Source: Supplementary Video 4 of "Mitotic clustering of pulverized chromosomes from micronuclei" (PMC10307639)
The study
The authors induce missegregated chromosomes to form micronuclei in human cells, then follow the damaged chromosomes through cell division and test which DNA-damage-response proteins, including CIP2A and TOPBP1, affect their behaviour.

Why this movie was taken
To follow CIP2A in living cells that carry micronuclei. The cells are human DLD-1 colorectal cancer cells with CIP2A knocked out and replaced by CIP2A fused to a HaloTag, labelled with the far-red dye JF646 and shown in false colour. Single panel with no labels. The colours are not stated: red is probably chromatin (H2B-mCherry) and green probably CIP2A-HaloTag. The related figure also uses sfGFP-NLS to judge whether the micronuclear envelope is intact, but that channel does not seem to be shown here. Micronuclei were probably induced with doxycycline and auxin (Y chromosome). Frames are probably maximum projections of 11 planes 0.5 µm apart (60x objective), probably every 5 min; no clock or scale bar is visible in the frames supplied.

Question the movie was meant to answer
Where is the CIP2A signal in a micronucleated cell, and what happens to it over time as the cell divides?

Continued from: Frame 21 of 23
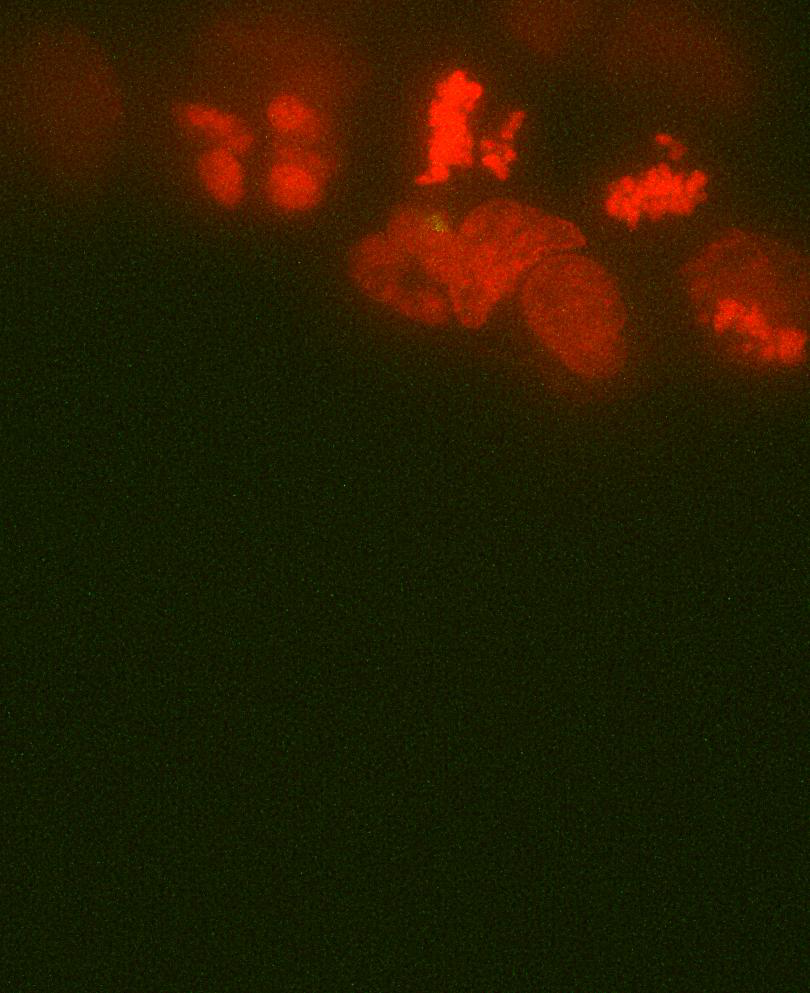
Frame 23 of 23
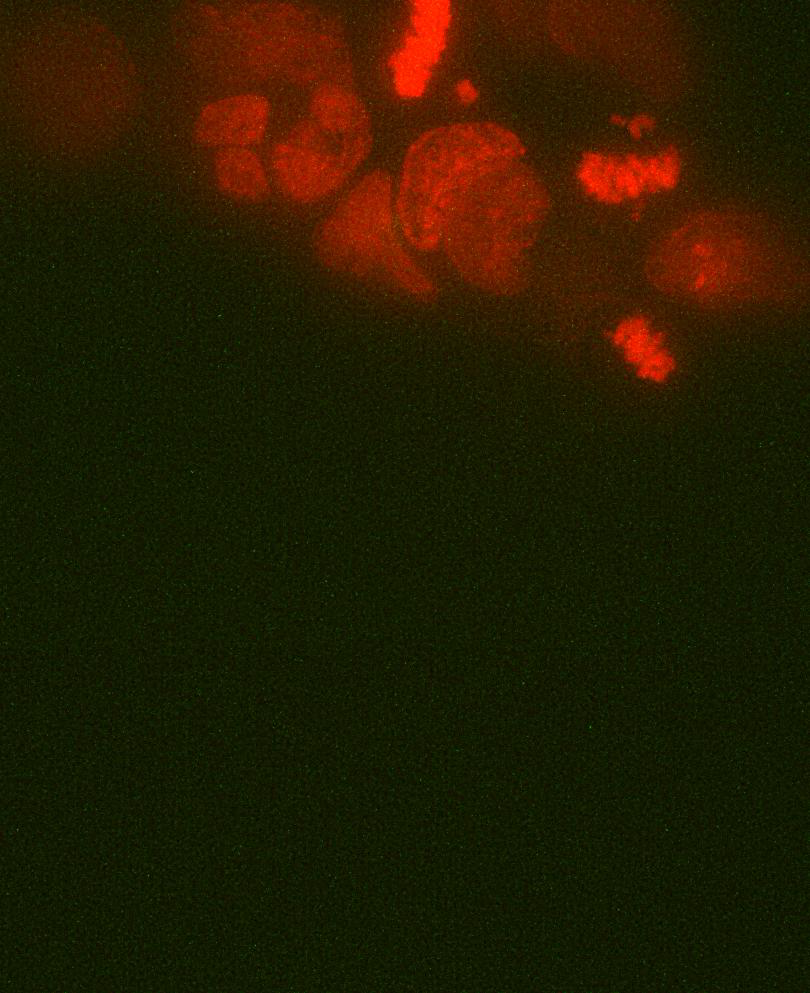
The CIP2A-inheriting daughter has largely returned to interphase, and its CIP2A assembly has lost its sharp form but not vanished. A broad, weak CIP2A signal, about 30–40% of that seen before the fade, stays at the same place, between the smooth left-hand nucleus and its folded neighbour, and is slightly stronger in the last frame than in the one before. Photobleaching is therefore a poor explanation. From other work, CIP2A is exported from intact interphase nuclei (PMC9288427), so it has probably begun to disperse as the envelope re-formed, but a residue moving out of focus would look similar. The two daughters overlap with each other and with older nuclei, so I cannot say whether this residue is inside a nucleus, and no H2B body marks where any fragments went.

The left neighbour's daughters swell and smooth into early interphase nuclei; one remains as two lobes or separate bodies. The upper mitotic cell's outlying chromosomes shrink to one visible piece as more probably congress. The right-hand cell straightens its plate but keeps stragglers on both sides, while its lower neighbour's plate is compact. None enters anaphase or shows CIP2A.

Overall, one peripheral CIP2A assembly persisted through mitosis and passed to one daughter, supporting but not proving clustered fragments.

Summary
Micronuclei can expose damaged DNA to CIP2A; in other work, CIP2A and TOPBP1 then hold the fragments in one cluster that passes to one daughter (PMC10937182). Times assume 5 min per frame. One CIP2A assembly lies between interphase nuclei at 0 min. It stays at the tip of one nucleus as that nucleus enters prophase (25 min), and overlaps the edge of the prometaphase chromosomes (35 min) without spreading onto them. By 60 min most chromosomes are aligning while CIP2A stands apart. At 70 min the plate is compact and has turned by about 40°, while CIP2A, now a hollow loop, has not turned with it. Anaphase follows at 75 min, and the whole visible assembly accompanies one chromatid set, to the side of the spindle axis. It lies beside that daughter's decondensing chromatin at 85 min, loses about half its signal between 95 and 100 min, and remains as a broad, weak signal at 105–110 min as interphase nuclei re-form. Neighbours divide or enter mitosis without visible CIP2A assemblies. An older mitotic cell stays in probable prometaphase, with an outlying chromatin piece, and is never seen in clear anaphase.

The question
Partly answered. CIP2A concentrates in a single extranuclear assembly (frames 1–6), overlaps or borders the outer chromosomes without spreading (frames 8–12), stands clear of the plate (frames 13–15), passes visibly undivided to one daughter (frames 16–18), then fades and broadens to roughly a third of its former signal (frames 21–23). A companion movie with the Y chromosome labelled shows a cluster taking the same route, off the plate and then with one chromatid set. This fits CIP2A holding fragments from a micronucleus in one cluster. The movie does not prove it, because H2B in the assembly is at most a trace and no envelope marker is shown, so neither the micronucleus nor its rupture is established. The final fade is too abrupt for steady bleaching; release and defocus remain, and the fragments' fate is unknown. One cell, without a CIP2A-loss comparison of the same kind, cannot show that CIP2A does the tethering.

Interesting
1. CIP2A is concentrated before the main nucleus enters mitosis. This could mean early micronuclear rupture, in which CIP2A is known to form diffuse and punctate patterns (PMC10937182). A midbody remnant remains open. A centrosome is unlikely, because the assembly does not turn with the spindle and lies off its axis in anaphase. Confidence is high for the timing and moderate for rupture. Filming sfGFP-NLS, then staining for γH2AX, Y-chromosome DNA and pericentrin, would test it.

2. The assembly changes from streak to foci to hollow loop, with little or no H2B inside. Its interphase H2B is under 1% of a neighbouring nucleus, which a whole Y chromosome would barely exceed, and a labelled Y cluster in the companion movie also shows only faint H2B. Weak H2B is therefore no evidence against DNA. CIP2A may coat sparse fragments, or form a scaffold larger than its DNA. Confidence is moderate for the shapes and low for the cause. Super-resolution CIP2A and TOPBP1 imaging with Y-chromosome FISH could separate these.

3. The older cell remains in probable prometaphase for about 90 min, until it is lost from view. Its outlying chromatin holds at about one and a half rosette radii from the centre for some 35 min before meeting the rosette. A persistently unattached or wrongly attached kinetochore may sustain the checkpoint, although phototoxicity is possible. Confidence is moderate. MAD1 and CENP-A imaging, an MPS1 inhibitor, and lower-light controls would test it.

